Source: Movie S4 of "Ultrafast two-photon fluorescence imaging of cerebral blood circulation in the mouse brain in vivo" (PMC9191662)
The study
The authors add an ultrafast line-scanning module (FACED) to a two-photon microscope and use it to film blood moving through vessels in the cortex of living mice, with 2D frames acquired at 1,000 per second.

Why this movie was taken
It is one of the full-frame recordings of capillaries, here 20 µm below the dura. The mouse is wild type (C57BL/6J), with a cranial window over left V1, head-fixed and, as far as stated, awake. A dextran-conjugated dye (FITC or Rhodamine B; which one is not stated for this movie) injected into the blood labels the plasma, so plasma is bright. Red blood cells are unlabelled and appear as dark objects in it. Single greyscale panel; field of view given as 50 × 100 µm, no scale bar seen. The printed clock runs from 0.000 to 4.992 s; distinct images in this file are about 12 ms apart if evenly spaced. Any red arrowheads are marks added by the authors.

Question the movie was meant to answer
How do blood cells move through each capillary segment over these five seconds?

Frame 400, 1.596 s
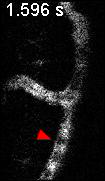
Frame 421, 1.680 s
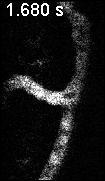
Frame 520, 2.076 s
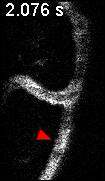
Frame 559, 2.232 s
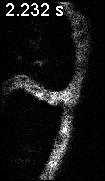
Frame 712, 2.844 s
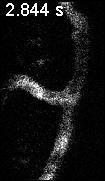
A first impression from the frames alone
The upper limb speeds up while the lower capillary runs backward, pointing to a pressure drop at the far end of the lower feeder. Seen: from 2.076 to 2.136 s the lower train retreats about 11 µm at up to 0.24 mm/s. The upper limb rises to about 0.8 mm/s and the side branch probably falls to about 0.6 mm/s while still draining. Established: a blocked outflow would raise fork pressure and slow both feeders. Inference: pressure beyond the far end of the lower capillary fell, so the upper limb briefly supplied both the branch and the backflow. A rise in the upper limb's own supply would also speed that limb, but should raise the outflow. Speeds in the upper limb and branch rest partly on pattern matching at 12 ms.

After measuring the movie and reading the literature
One feeder speeds up while its partner reverses
At one fork where two tiny brain vessels join, blood in one feeder briefly ran backward while the other feeder sped up and the shared outlet slowed, which suggests, without proving, that the disturbance lay on the reversing feeder's side rather than at a blocked outlet.

What could not be tested comes first. Pressure was not measured, the vessels upstream of both feeders are out of view, full-rate frames were unavailable, and no other opened movie shows a reversal at a fork. In the one comparable converging fork, Movie S2, which shows no clear reversal, the feeders were not opposed.

Within Movie S4, an upper limb and a lower capillary join and drain through a side branch. The first reader reported that the upper limb sped up while the lower one ran backward. For that third reversal, one event, this holds. The lower limb reached -0.21 mm/s, the upper rose from 0.62 to 0.79 and returned to 0.63, and the branch fell from 0.80 to about 0.5-0.6. The lower trace matches the authors' own plot. The upper rise survives changes of region, smoothing and frame spacing. Simulated noisy trains with no speed change seldom imitate it, at most 2% of runs. The branch value is weaker, resting on one frame spacing.

How far does it extend? The upper limb rises in 3 of 3 stops or reversals, but only the third exceeds every one of 192 quiet windows; the other two lie near the 97th percentile. The branch falls in 2 of 3. A lesser dip at 4.44 s goes the other way: branch down, upper flat. Outside such episodes the feeders are barely opposed before 3.65 s (r = -0.20, p = 0.23). In favour, one mirror episode at 3.8-4.1 s shows the upper slowing while the lower speeds up, and the three velocities fit an approximate volume balance, though it misses the branch by about 0.06-0.07 mm/s at each stop.

The cause is inferred. A blocked outlet should slow both feeders, and a rise in upper supply alone should raise the branch; neither fits the third reversal. A pressure fall beyond the lower feeder's far end does fit. A shared parent vessel diverting flow to the upper limb fits nearly as well, and better at 1.1 s, where the branch did not fall. So the side of the disturbance is probable for one event; the simple pressure drop is not proven.

The paper reports these reversals and plots the lower limb only (Fig. S1C,D). The nearest paper opened, PMC6750893, shows one negative velocity correlation at a diverging fork, none at most forks, and time-averages at converging ones. What remains new is small: three limbs seen together through one reversal. It is a new case of expected flow redistribution.

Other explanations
Common-source shunt: a shared parent diverts flow from lower to upper. For: the undiminished branch at 1.1 s and the mirror episode. Against: the upstream is unseen, nothing tests it. About 25%; can coexist with the favoured account.
Rise of upper supply alone: for, upper rises. Against, branch should rise but falls in 2 of 3. About 5%.
Blocked outflow: for, branch falls, and the 4.44 s dip (branch down, upper flat) leans this way. Against, for the third reversal the upper should slow but rises. Under 5% for that event; open for 4.44 s.
Motion or scan artefact: for, the mouse is probably awake; against, shifts at most 0.04 px and limbs change oppositely. Under 2%.
Pattern-matching error: for, low upper correlation and 12 ms sampling. Against, sub-regions and two lags agree and simulated no-step trains rarely give 0.75. About 5% for upper, 15% for the branch value, which rests on one lag.

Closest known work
Nearest: PMC6750893 (opened, passages). In vivo and simulated capillary forks. One example of negatively correlated outflow velocities at a diverging fork, ascribed to alternating red cells; most forks show none. Converging forks were measured too, as time-averages. It calls for work on transient flow. Left as new here: one converging fork, during a reversal, all three limbs in the same frames.
PMC9191662 (source, opened): same reversals, lower limb only.
PMC9270315 (opened, passages): theory of self-sustained oscillations in a three-node network, where the redundant vessel may flow either way.
PMC10495839 (opened, passages): capillary stalls; keyword passages gave nothing on flow in connected vessels.
Flow redistribution around an obstructed vessel is established knowledge. Ten searches of openly licensed papers found no report of this at tens of milliseconds; that is a limited search.

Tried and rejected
Could not be run: full-rate S4, pressures, upstream junctions, a second reversing fork. 
Came out against a wider claim: opposition in S2; upper rise at the 4.44 s dip; opposition outside episodes; a stricter null for the first two stops.
Rejected as uninformative: lag order of upper and lower (72 ms windows); branch at 24 ms; width-averaged kymographs of the branch. Three stops about 0.5 s apart do not continue, so no rhythm is claimed.

